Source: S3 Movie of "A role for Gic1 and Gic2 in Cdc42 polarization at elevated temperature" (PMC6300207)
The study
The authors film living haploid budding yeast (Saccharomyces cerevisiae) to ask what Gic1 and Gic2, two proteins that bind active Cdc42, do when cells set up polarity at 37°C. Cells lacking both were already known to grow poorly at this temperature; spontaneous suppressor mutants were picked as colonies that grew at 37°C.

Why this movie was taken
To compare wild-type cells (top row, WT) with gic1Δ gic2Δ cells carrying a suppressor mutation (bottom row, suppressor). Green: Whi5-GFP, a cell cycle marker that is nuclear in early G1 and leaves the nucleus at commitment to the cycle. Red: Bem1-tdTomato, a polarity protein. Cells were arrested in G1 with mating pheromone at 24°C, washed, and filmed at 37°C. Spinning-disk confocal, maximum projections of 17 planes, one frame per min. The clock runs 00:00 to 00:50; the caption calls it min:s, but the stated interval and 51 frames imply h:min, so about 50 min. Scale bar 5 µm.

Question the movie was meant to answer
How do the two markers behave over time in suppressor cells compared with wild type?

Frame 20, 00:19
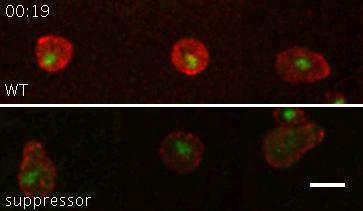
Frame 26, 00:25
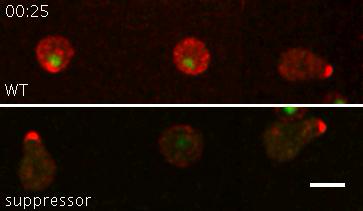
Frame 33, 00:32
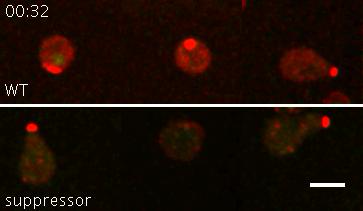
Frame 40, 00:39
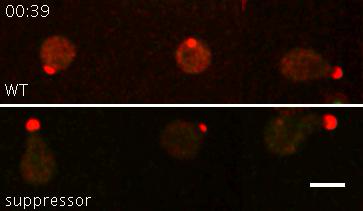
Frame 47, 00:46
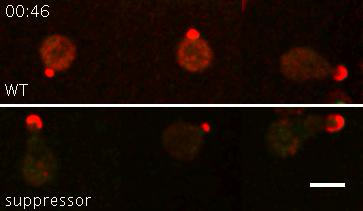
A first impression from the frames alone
A broad Bem1 arc holds one place for several minutes before Whi5 leaves, then narrows as Whi5 leaves. Bem1 gathers near the nucleus from 00:25-00:28 and forms a strong arc by 00:30, yet nuclear Whi5 is still visible at 00:32 and fades out only by about 00:35. The arc shrinks to a compact dot over 00:35-00:38. The pear-shaped wild-type cell does something similar faster: a broad arc at 00:21 with partial nuclear Whi5, then a tight cap by 00:24-00:25. The middle cell, already without nuclear Whi5, has a compact patch from 00:30. Cdk1 may therefore be needed less for starting polarity than for focusing it, through septin or Cdc42 GAP regulation, for example. That role is inference; Whi5 exit is also an imperfect readout of Cdk1 activity.

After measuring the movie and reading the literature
Broad yeast polarity arc narrows around cell-cycle entry
In six normal budding yeast cells the polarity protein Bem1 first gathered as a broad arc within two minutes of the time half the cell-cycle repressor Whi5 had left the nucleus and later became compact, but in only one of the six did the tightening coincide with Whi5 leaving, and its cause was not tested.

What cannot be tested comes first: nothing in these movies blocks or measures Cdk1, septins or Cdc42 GAPs, so no cause of focusing can be shown.

Budding yeast commit to a new cycle when about half their Whi5 has left the nucleus. The first reader saw one wild-type cell in which a broad Bem1 arc sat beside a nucleus still holding Whi5 and then shrank as Whi5 vanished, and suggested that Cdk1 matters more for focusing polarity than for starting it.

The arc is real. After flickering cortical spots in frames 25-29, a stable arc forms at frames 29-30, is 3.6 µm long at frame 30, stays 2.4-2.8 µm through frame 35 and is 1.8 µm by frame 37. Whi5 is already falling when it forms (71% left), passes half at frame 31 and 20% at frame 36. Cytoplasmic green does not drop, so this is export.

The pattern is narrower than claimed. Of six wild-type cells measured, three here and three in S1, all six go from broad to compact and all six start within two minutes of half-exit, but the arc precedes half-exit in only two, and narrowing overlaps Whi5 exit in only one. In the other five it comes three to six minutes after Whi5 is below 20%. In S1's middle cell Whi5 is at 16% while the arc is at its broadest. The left cell stands out because its export is slow, and even there a first narrowing occurs with 40% of Whi5 left.

Some results leave the timing open. Scored at the left cell's final collapse, narrowing is equally regular from arc onset and from half-exit, so I do not claim either clock. The one measurable suppressor cell shows no arc wider than 1.9 µm and narrows eight minutes after onset. S1's right cell has a broad weak cap with full nuclear Whi5 at the start, probably left from pheromone. Red clipping and projection limit widths.

The source paper shows a broad then compact Bem1 tip in Fig 1B but plots only first detection, median 7.5 min after Start. My onsets are earlier, a mismatch I could not resolve.

Known work covers both halves: Bem1 activity before Start is disputed, and septins, GAPs and focused exocytosis narrow the Cdc42 cluster. Ordinary patch maturation is about 80% likely; that mechanism is inferred, not seen.

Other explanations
1. Cdk1 needed for focusing more than for starting polarity (first reader). For: left cell's final collapse (frame 37) is 1 min after Whi5 <20%; 1 of 6 cells. Against: its first narrowing comes with 40% Whi5 left; 5 of 6 cells narrow 3-6 min after Whi5 is gone; 6 of 6 arcs form when export is under way, so Cdk1 is not absent at the start. A later, higher Cdk1 threshold is untested. About 5%.
2. Leftover pheromone polarity. For: S1 right cell shows a broad weak cap (2.5-2.6 µm, frames 1-2) with full nuclear Whi5, which then shrinks and flickers without Whi5 exit. Against for the left cell: round, no tip, and no stable arc until frame 29. About 8%.
3. Saturation, projection or viewing angle. It can distort widths; it is unlikely to order six differently oriented cells the same way. About 5%.
4. Whi5 loss by bleaching: against, because cytoplasmic green is flat or rising in all six wild-type cells. About 2%. The neighbour-cell control failed (cells leave their boxes).

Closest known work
NEAREST OPENED: PMC3730058 (Okada 2013; passages): septin/GAP negative feedback and focused exocytosis reduce Cdc42 activity and narrow its profile around bud emergence. Same sharpening; differs in marker (Gic2PBD) and has no Whi5 timing in the passages read.
PMC5536948 (Witte 2017; passages): Bem1 accumulates at recruited Cdc24 only ~12 min after Whi5 export; Cdk1 promotes Bem1 assembly. Same Whi5/Bem1 comparison; optogenetic, and Bem1 later than here.
PMC7328677 (review; passages): two-step Cdc42 polarization; calls Bem1 activity before Start disputed, citing Moran et al 2019 for wild-type diploids. Moran 2019 was not found or opened; known only through this citation.
PMC12623784 (passages): model in which septin-associated GAPs shrink the Cdc42 cluster.
PMC4728132 (Wu 2015; passages): cluster competition; Whi5 exit taken as the signal for polarization.
LEFT AS NEW: only minute-scale arc-width timing against Whi5 in 6 haploid cells at 37°C, with no new principle.

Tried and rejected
The first onset rule failed on the main middle cell and was replaced after seeing that, so the rule was not fixed in advance. The left cell's narrowing is frame 32 by rule and 37 by eye; both reported. Suppressor middle and right cells could not be measured. Bleaching check on neighbours failed. S2 not quantified. The claim that narrowing is timed from arc onset rather than from Start was dropped: it depends on one cell.

